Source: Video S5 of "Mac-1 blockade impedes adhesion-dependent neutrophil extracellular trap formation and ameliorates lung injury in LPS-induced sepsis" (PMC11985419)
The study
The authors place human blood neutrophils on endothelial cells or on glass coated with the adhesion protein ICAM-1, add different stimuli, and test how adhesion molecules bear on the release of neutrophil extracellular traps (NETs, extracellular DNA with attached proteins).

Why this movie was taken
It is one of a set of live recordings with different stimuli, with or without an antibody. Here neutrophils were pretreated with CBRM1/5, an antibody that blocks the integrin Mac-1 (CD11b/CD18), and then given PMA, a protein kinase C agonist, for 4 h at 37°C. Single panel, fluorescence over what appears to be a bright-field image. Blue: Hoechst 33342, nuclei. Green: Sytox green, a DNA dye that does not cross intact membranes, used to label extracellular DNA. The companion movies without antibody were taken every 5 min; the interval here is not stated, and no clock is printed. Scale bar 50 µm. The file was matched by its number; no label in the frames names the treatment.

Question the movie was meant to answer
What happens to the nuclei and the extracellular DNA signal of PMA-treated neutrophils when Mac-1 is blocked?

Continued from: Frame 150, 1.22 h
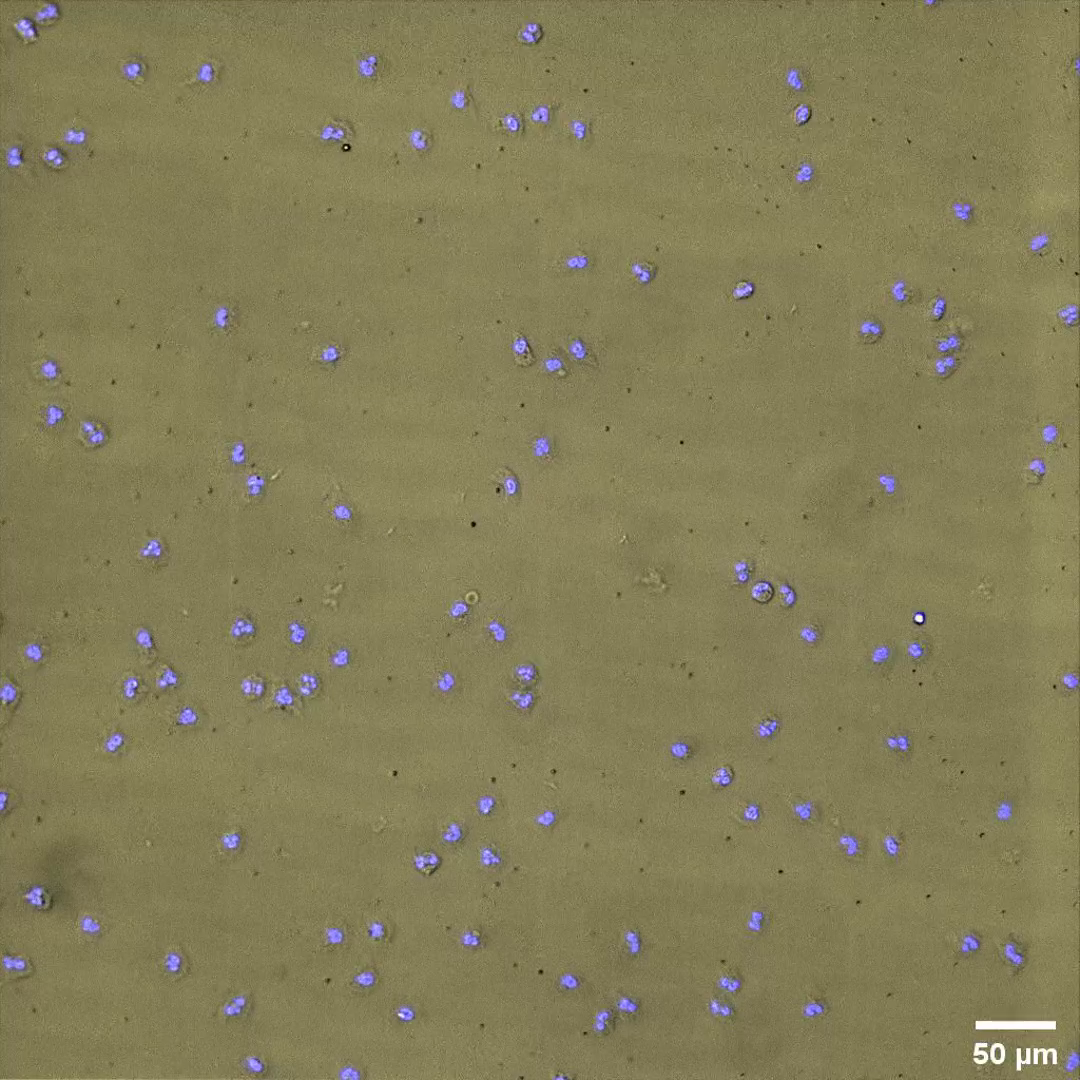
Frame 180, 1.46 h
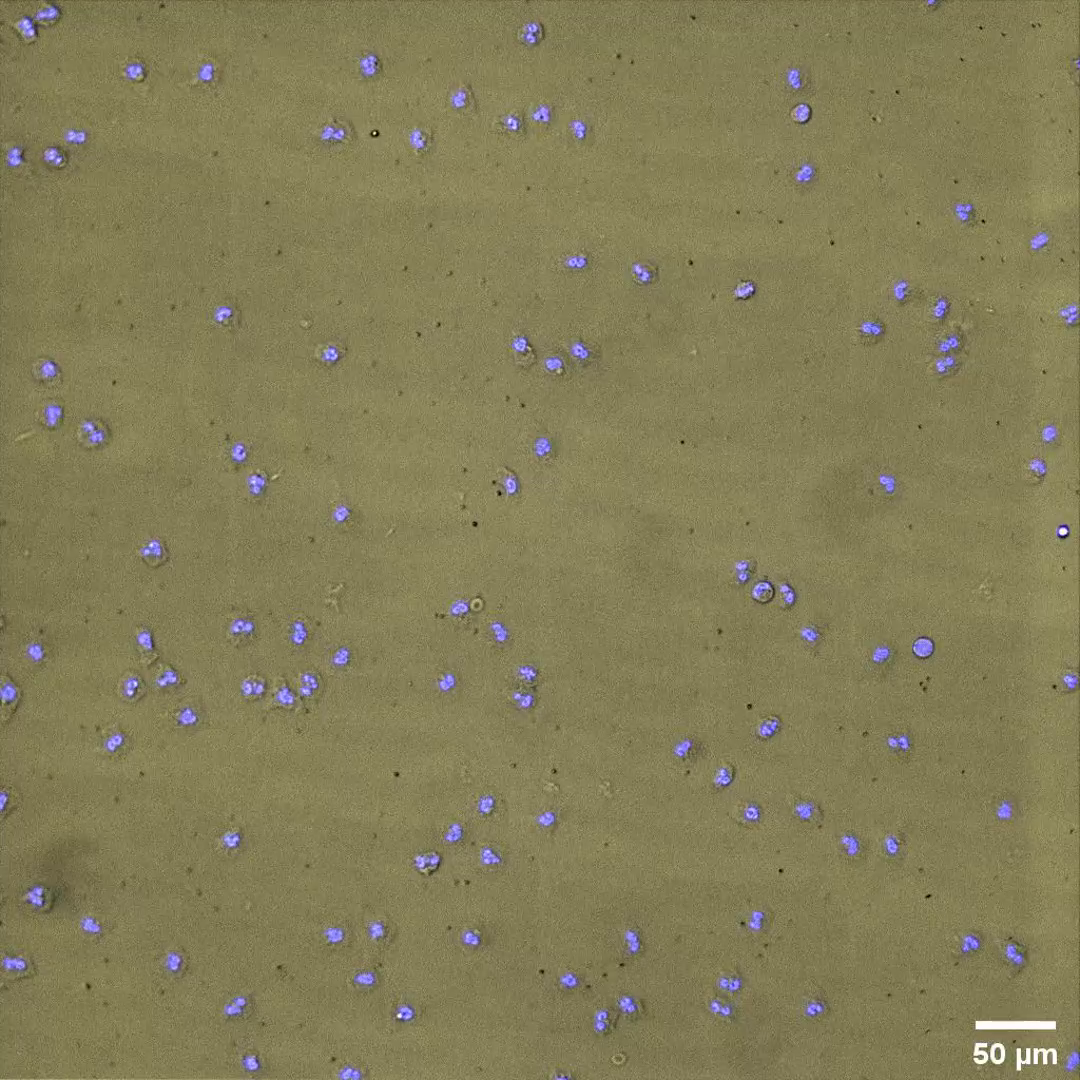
The first neutrophil has now lost its lobed nucleus, ending the uniform lag in at least one cell. At the right, beyond the three-cell cluster, its compact nucleus broadens into a loose-edged mass by about 80 minutes. About five minutes later the cell is a crisp disc some 13 µm across, filled almost evenly by Hoechst. Unlike the reversible lobe movements before, this fits chromatin decondensing and dispersing through a cell that rounds up. In other work, PMA-treated neutrophils reach this state when the nuclear envelope fails, after oxidants and granule proteases have loosened the chromatin. Apoptosis would condense the chromatin instead.

The disc shows no Sytox signal, so its plasma membrane probably still holds and no NET has been released. The upper-right cell with the oval rim is now round and its lobes are hard to resolve; it may be following or merely detaching.

Nearly all other cells keep compact lobes, so CBRM1/5 has not stopped every cell from decondensing, but one early responder cannot show whether it slows the population.

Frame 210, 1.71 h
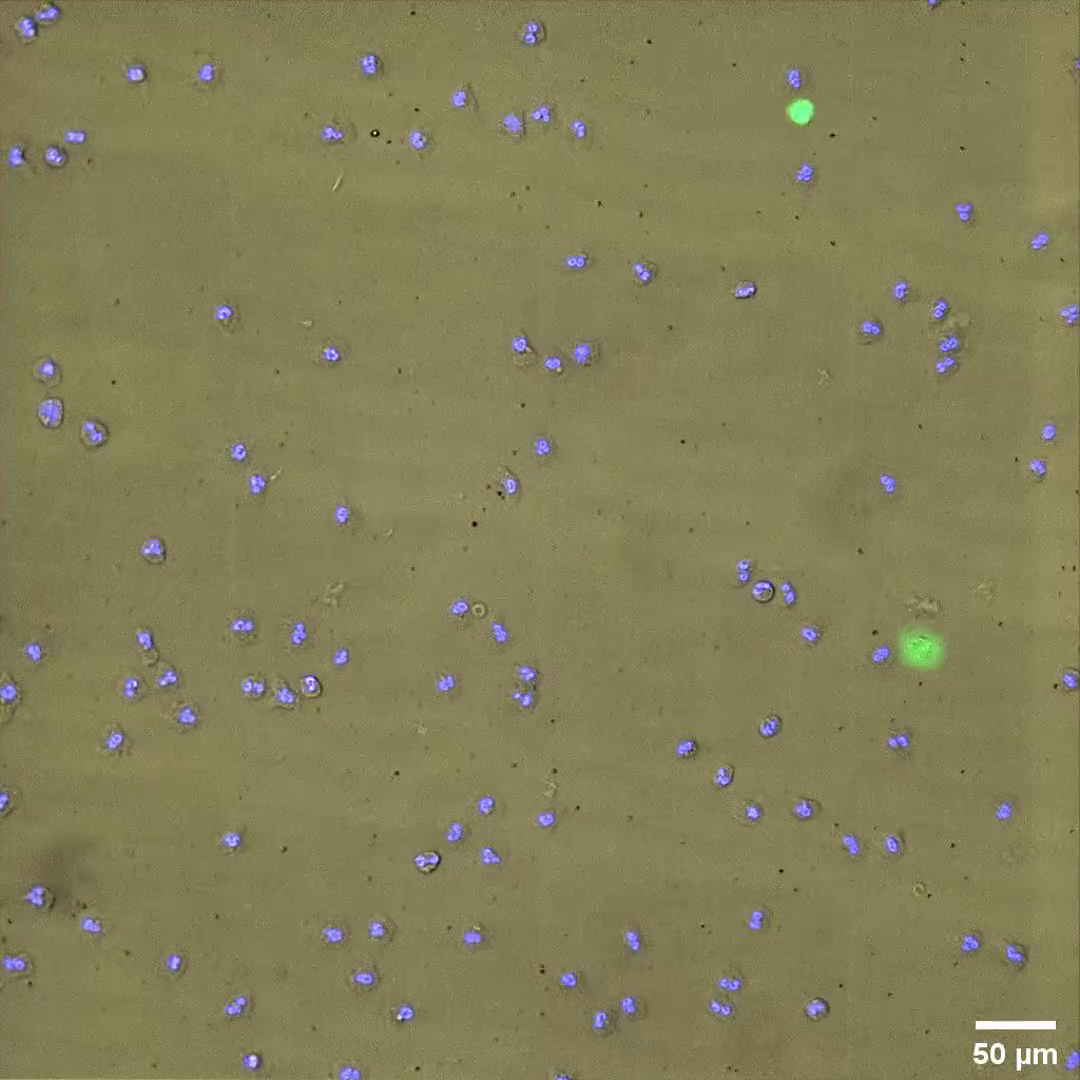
The first NET is now out: the neutrophil whose chromatin had filled a rounded cell loses its plasma membrane barrier, and Sytox reaches its DNA. Within one recorded step, the 13 µm disc becomes a diffuse cloud that brightens and settles at about 30 µm across, well beyond the old cell edge. This supports the earlier reading of decondensation before rupture. Release is abrupt, probably because swollen chromatin expands once the membrane gives way; later brightening probably reflects more dye binding as Hoechst fades.

The upper-right round neutrophil also becomes Sytox-positive, so it was dying, not merely detaching. Its DNA stays compact, with a sharp edge about 16 µm across, so this is membrane failure without clear NET spread.

A left-edge neutrophil swells and its nucleus broadens, and a few others lose lobe definition, perhaps entering the same path. Most nuclei remain lobed and exclude Sytox. CBRM1/5 therefore does not prevent PMA-driven NET release in every cell, but without a control its effect on frequency or timing is unknown.

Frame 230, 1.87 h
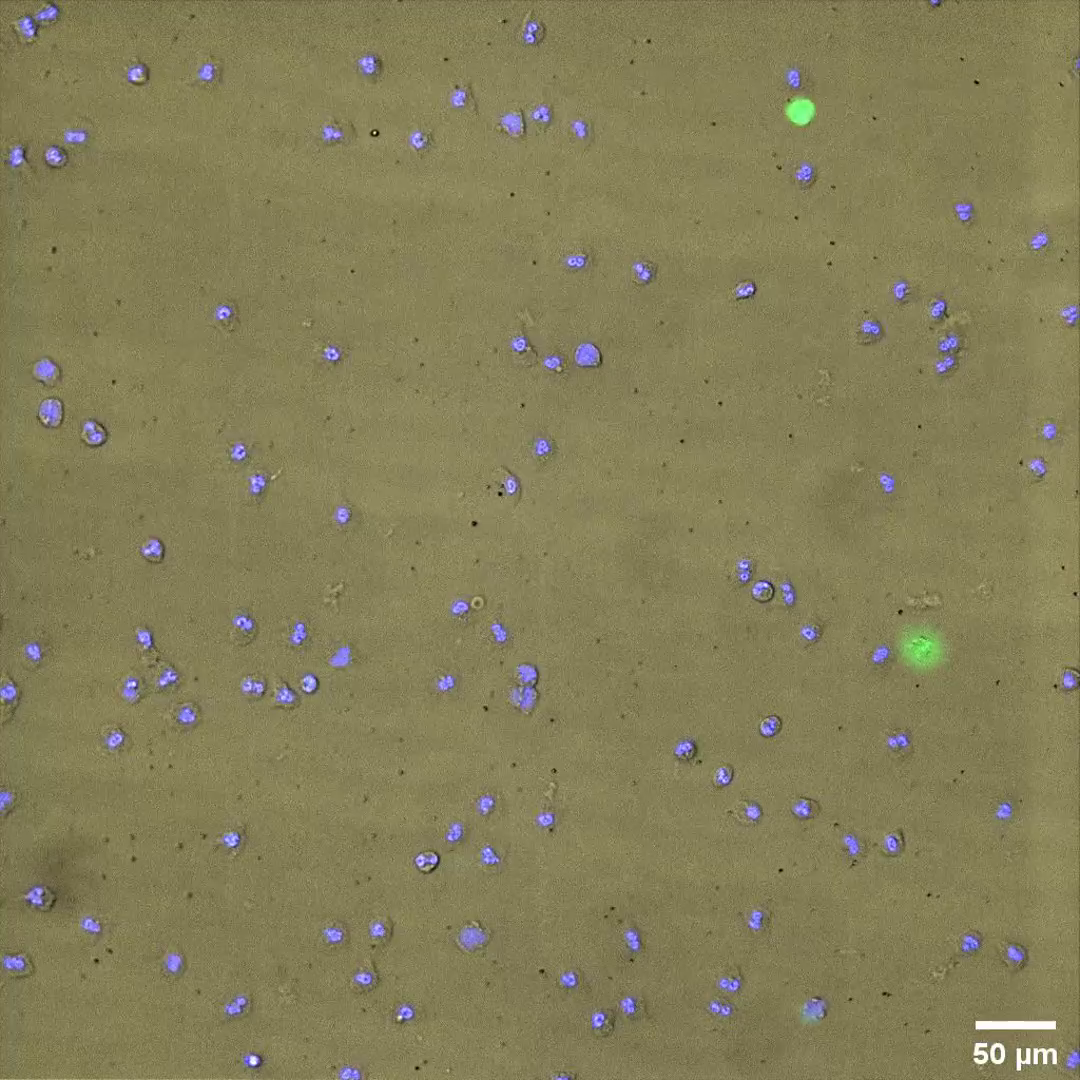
Chromatin decondensation is now spreading through a minority of the neutrophils, each on its own schedule. In the central trio, one nucleus whose lobes had just begun to merge becomes a smooth Hoechst-filled disc about 16 µm across within one recorded step, then holds that form through the next step, about five minutes later, without Sytox. Its nuclear envelope has probably failed while its plasma membrane still holds. Two adjoining cells below the centre broaden more gradually, and a neighbour to their left turns into an angular, lobeless mass, probably because its chromatin fills a cell that is still spread. Rounding up is therefore not required at this stage.

Near the lower edge, a rounded neutrophil gains faint Sytox on one side from about 1.82 h, one step after its lobes blur into a disc, suggesting a local membrane breach with early DNA leakage, not yet a clear NET. The first NET stays near its earlier size, and the compact Sytox-positive cell still does not spread.

Most nuclei remain lobed, so CBRM1/5 permits this pathway, but any delay needs the control.

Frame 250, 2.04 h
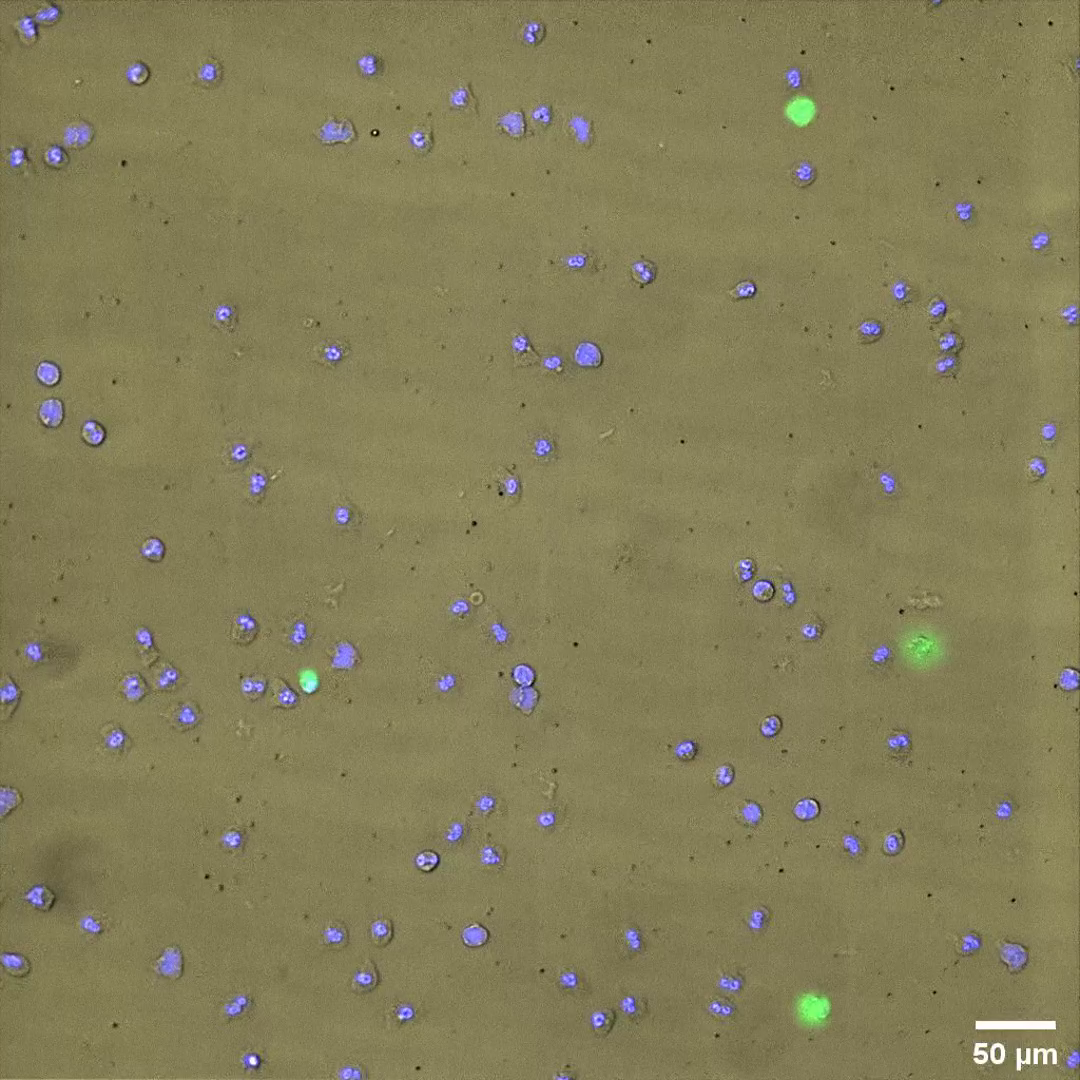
Chromatin decondensation is gathering pace: several more neutrophils lose their lobes, including cells at the upper left, lower left and far lower right. Some broaden while still spread, whereas others become smooth discs. A broad, irregular cell near the lower centre and one at the left edge now round up with crisp rims, so decondensation can come before rounding. The adhesive cytoskeleton probably fails or contracts after chromatin has filled the cell.

Membrane rupture lags behind. The lower-edge neutrophil with the faint leak becomes strongly Sytox-positive in one recorded step, with a ragged edge about 22 µm across, which supports early breach and modest DNA release. The small rounded cell in the lower-left group gains Sytox over two steps but stays about 11 µm wide, so it may be dying without NET spread. The central disc has excluded Sytox for roughly 18 minutes.

With CBRM1/5 present, PMA is still advancing this pathway, though most nuclei remain lobed.

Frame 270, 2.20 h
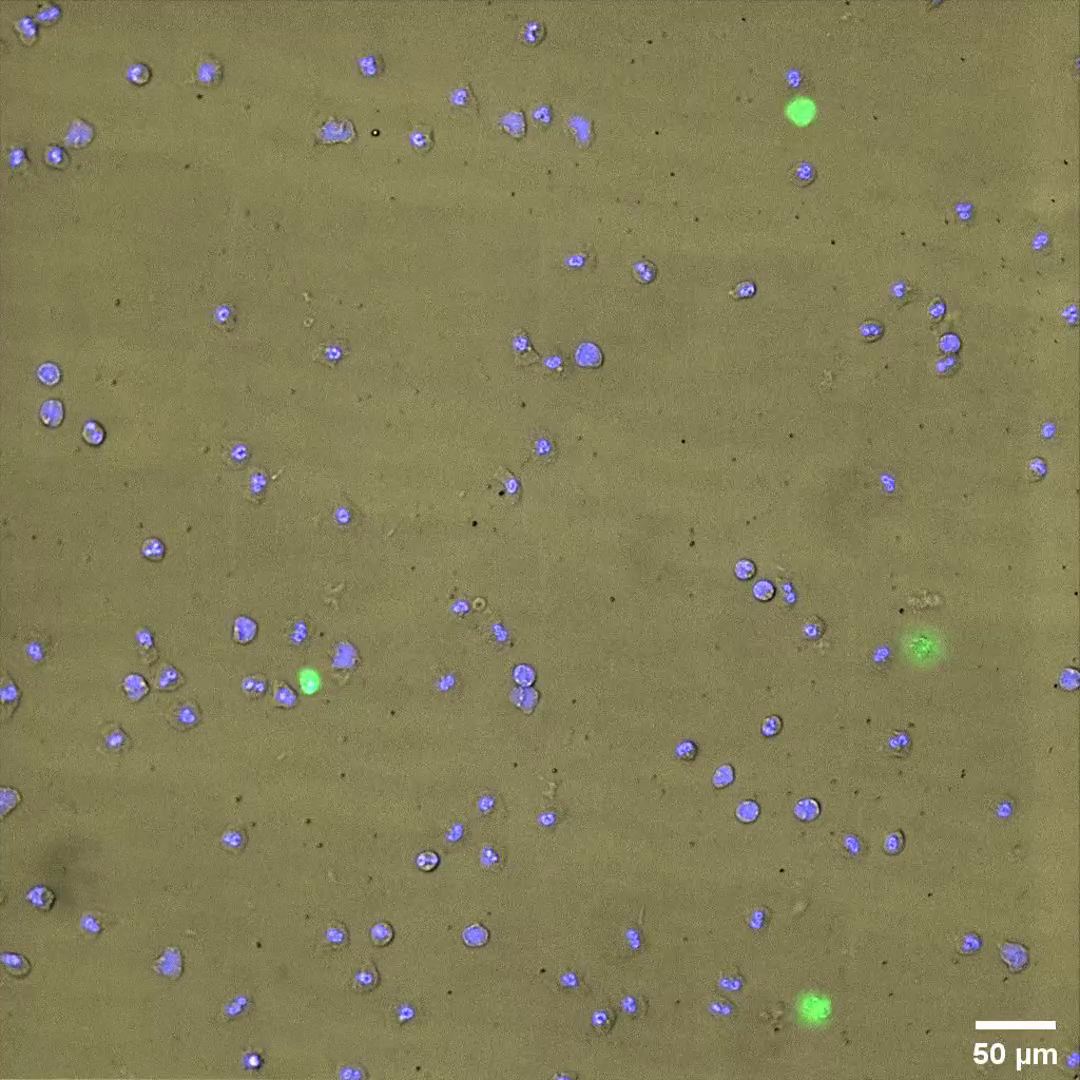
More neutrophils are decondensing their chromatin, but no new cell loses its plasma membrane barrier, so intact, DNA-filled cells are accumulating. In the lower-left group, one cell's lobes merge into a broad mass while it still has a granular, spread margin; within about five minutes that margin draws in and a crisp rim appears. This supports decondensation before rounding. A spread, lobeless cell in the lower right also rounds into a smooth disc, and two lobed cells, one in the right-hand trio and one in the upper-right chain, become small discs. Other cells stay flat and angular with dispersed chromatin, so adhesion gives way at different times, probably as the cytoskeleton and contacts fail.

The small dying cell in the lower-left group goes from partly to uniformly Sytox-positive, probably as dye reaches all its DNA, but releases no wide cloud. The central disc has now excluded Sytox for nearly half an hour, so decondensation does not force immediate rupture. Whether Mac-1 blockade prolongs that wait needs the control.

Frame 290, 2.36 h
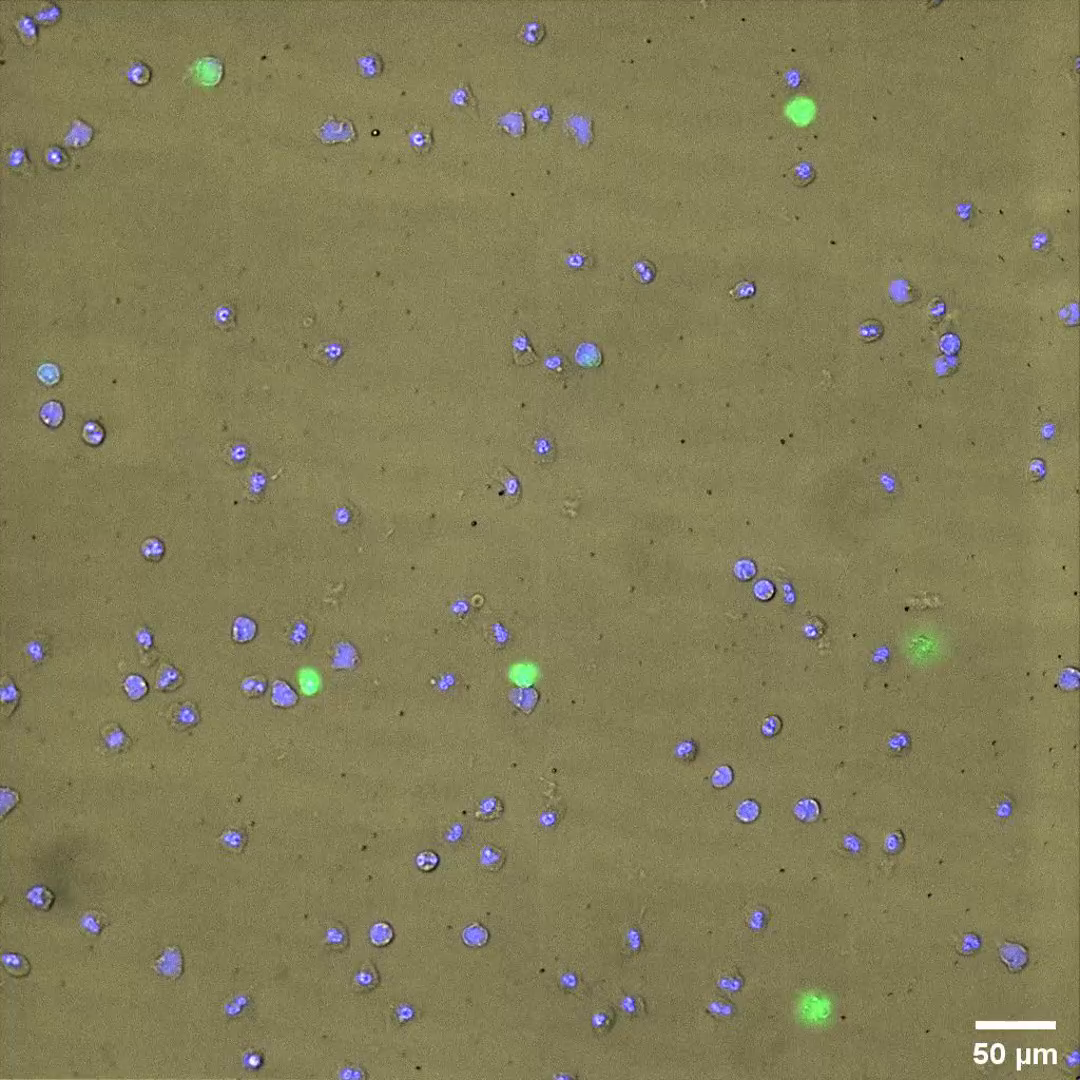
Plasma membranes are now giving way in the backlog of DNA-filled neutrophils: four more admit Sytox, roughly doubling the positive cells. The upper cell of the pair below the centre lights up in one recorded step and brightens in the next, its DNA widening only modestly to about 19 µm. An upper-left cell decondenses, rounds up and becomes Sytox-positive within about ten minutes, with a faint haze just beyond one edge of its rim.

The central disc, by contrast, waited about 35 minutes and now takes up Sytox on one side only, while a left-edge disc stains weakly. Such partial staining suggests a small local breach, with dye entering before DNA escapes. None of the four has yet formed a wide cloud like the first NET, so permeability and DNA expulsion are separable steps.

New cells keep entering the pathway, including two in the upper-right chain whose lobes dissolve. Mac-1 blockade clearly permits both decondensation and rupture; whether it limits DNA spreading needs the control.

